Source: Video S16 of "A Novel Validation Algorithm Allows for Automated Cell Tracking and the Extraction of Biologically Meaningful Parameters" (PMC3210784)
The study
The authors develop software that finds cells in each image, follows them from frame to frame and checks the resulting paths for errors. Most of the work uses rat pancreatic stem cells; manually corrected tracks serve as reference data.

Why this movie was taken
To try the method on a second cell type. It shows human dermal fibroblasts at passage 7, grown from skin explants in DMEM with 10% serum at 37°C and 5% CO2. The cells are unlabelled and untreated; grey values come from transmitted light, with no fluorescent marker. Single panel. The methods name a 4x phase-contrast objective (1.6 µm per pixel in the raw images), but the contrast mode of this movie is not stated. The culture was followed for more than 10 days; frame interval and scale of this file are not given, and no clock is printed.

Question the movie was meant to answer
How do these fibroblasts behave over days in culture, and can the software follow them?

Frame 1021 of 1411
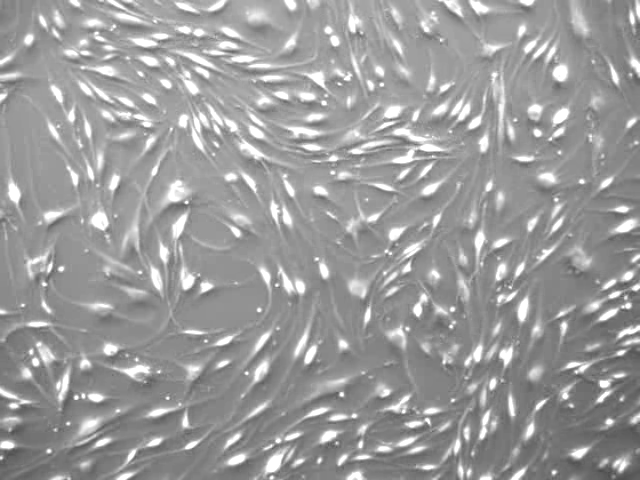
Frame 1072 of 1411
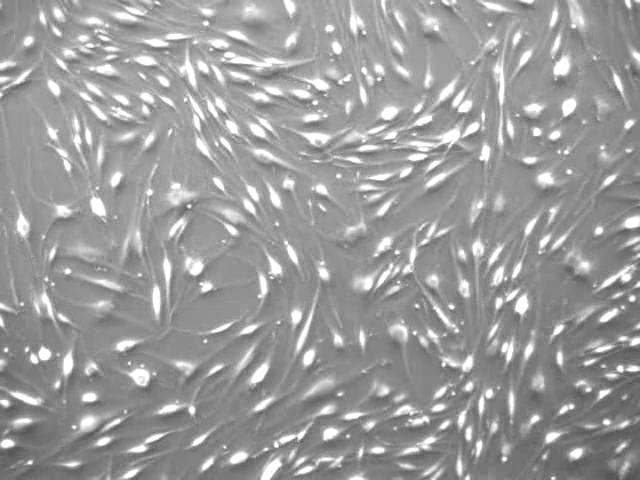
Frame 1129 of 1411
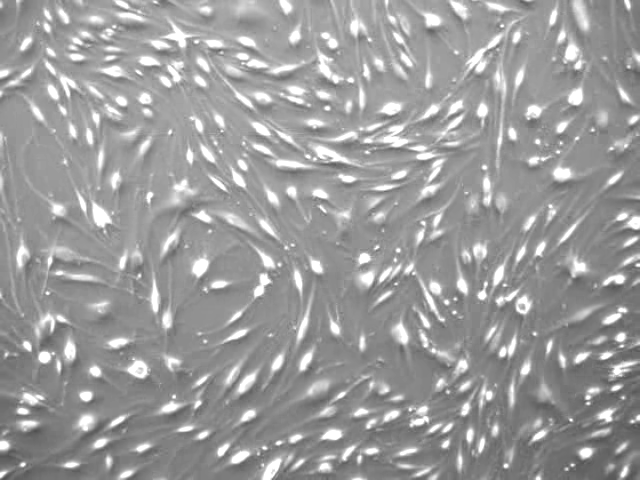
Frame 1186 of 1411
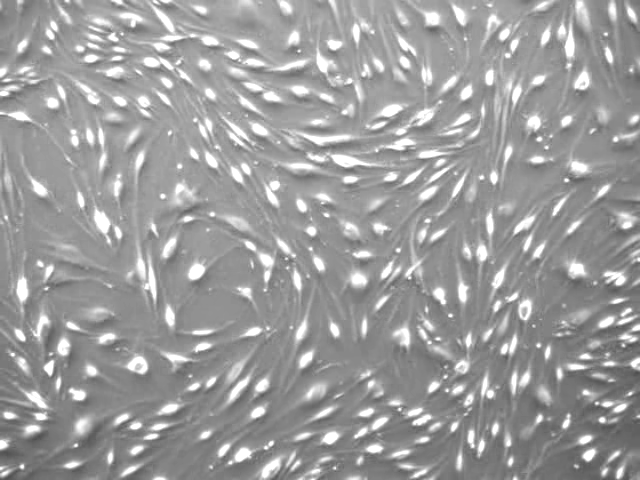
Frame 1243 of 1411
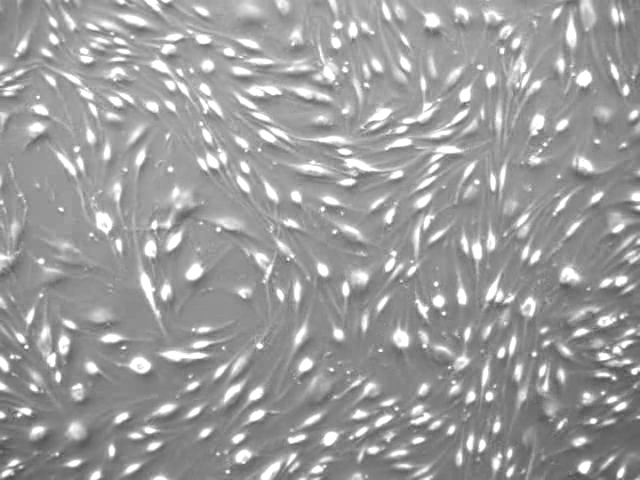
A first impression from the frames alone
A nearly closed ring of curved cells encircles one compact, almost immobile cell. From about 1008 to 1411, curved spindles and thin processes run around the clearing rather than into it. One compact bright cell sits inside, clearest at 1088-1290. The notes record the clearing and its immobile cell separately, not the ring geometry. If the axis really turns once around the clearing, this is a vortex-like +1 orientation pattern. In nematics such a pattern usually splits into two +1/2 defects unless something stabilises it. A low-density core, matrix laid down earlier, a poorly adhesive patch, or repulsion or traction from the central cell could hold it. The ring may also be chance, since cells cross the clearing.

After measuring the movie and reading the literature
Crowded fibroblasts keep a rough ring around a gap
In one of four views of human skin fibroblasts filling a dish, one shrinking gap stayed rimmed by cells lying along its edge; the ring is really two ordinary alignment faults on opposite sides that stay put like most others in that crowded view, and the bright cell inside is off-centre and shows no sign of steering it.

First, what could not be tested: nothing was stained or removed, so the cause of the ring is inferred, and the tangential ring was seen in only 1 of 4 fibroblast fields.

The ring is there. Spindles and thin processes rim a clearing at centre-left. A tangential-order measure, checked on synthetic patterns, picks this site as the strongest throughout frames 1050-1411, its centre stable to about 5 pixels. Net charge is +1 in 16 of 18 time bins after 1060.

Details change. The ring begins near frame 898, not 1008. It is not a single vortex point: a full turn at 40 pixels occurs in 0 of 9 time bins. The charge sits in two half-turn defects at opposite edges, 86 ± 11 pixels apart without trend. The expected splitting has already happened. The compact cell is off-centre, not alone, and moves at the median speed of tracked cells.

Does that cell hold the ring? Its excursion of over 30 pixels was not followed. A shared sideways drift before 1060, its early presence and its processes keep the idea alive at about 8%.

Nor is the ring specially stabilised. Cell axes persist as well elsewhere (0.78) as in the ring (0.74), and 9 of 10 half-turn defects in this field stay in place. This is not universal: over four fields, 22 of 35 persist. Ring cells do not circulate (16 against 15 tracks), though those near the ring are mostly faster than the field median. The pattern outlasts the movement of its cells.

A lasting net +1 is not unique. S15 holds a radial one and S17 an untidy one. None of the three holds a late tangential ring; S18 has a gap with tangential cells on three sides.

The best account, about 70%, is a gap between streams: cells lie along its edge, two defects remain, and crowding keeps them while the core fills, from half to average coverage. Emptiness alone predicts rims weakly, so local geometry or chance contributes. A non-adhesive or matrix-coated patch is possible at about 15%.

Figure S2 plots only density, confluency and cell area, and the passages read do not mention alignment. Fibroblasts rimming gaps are known, as are stationary half-turn defects and fibroblasts on imposed +1 patterns. This is one spontaneous example of a known kind, of modest interest.

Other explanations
1) The compact cell organises or holds the ring (about 8%). FOR: it was in the clearing before the ring closed, has processes reaching neighbours at 838-925, and x positions correlate before 1060 (rho 0.79). AGAINST: its y excursion of over 30 px is not followed (rho -0.28); step correlations are 0.09 (y) and 0.31 (x) before 1060, 0.19 and -0.11 after. Removing the cell, the decisive test, cannot be done here.
2) A poorly adhesive patch or matrix laid down earlier (about 15%). FOR: the site lasts about 500 frames, with core coverage in the lowest 2-8% of the field up to 1201. AGAINST: cells sit in and cross it, and coverage reaches the 39th percentile at 1399. Untested: no stain.
3) A true unsplit +1 vortex (about 4%). AGAINST: +1 at r=40 px in 0 of 9 bins; two defects are resolved in most windows.
4) Imaging or analysis artefact (about 3%). AGAINST: visible by eye, controls behave, stable centre.

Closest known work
Nearest: PMC4799373 (opened, passages): fibroblasts align along and migrate both ways around a gap whose centroid stays put. Differs: 3D collagen, cut wound, closure within 24 h.
PMC10372565 (opened, passages): 3T6 fibroblasts on circular ridges form imposed +1 defects without large-scale collective migration; speeds decay with density; core cells can be isotropic. Differs: the +1 is imposed by the substrate.
PMC10019763 (opened, passages): some +1/2 defects become stationary in unpatterned C2C12 sheets because of deposited matrix. Differs: cell type, focus on bilayering.
PMC13469578 (abstract only): defects and spontaneous holes in MDCK sheets.
Two further papers tried by id were not in the open collection; no claim rests on them.
Left as new: one spontaneous gap in an unpatterned dermal fibroblast sheet whose rim holds a lasting pair of +1/2 defects.

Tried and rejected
Central-cell control: no joint movement apart from the early x drift. Rotation: 16 tracks against 15. Special stability: not above the rest of the field. Empty patches in general carrying tangential rims: weak, absent in several bins. Uniqueness of lasting net +1: rejected, S15 and S17 have other forms. Single-frame winding at small radius samples few cells, so time averages and several smoothing lengths were used. Two runs returned no output and were replaced by a check. Cell links are nearest-neighbour.

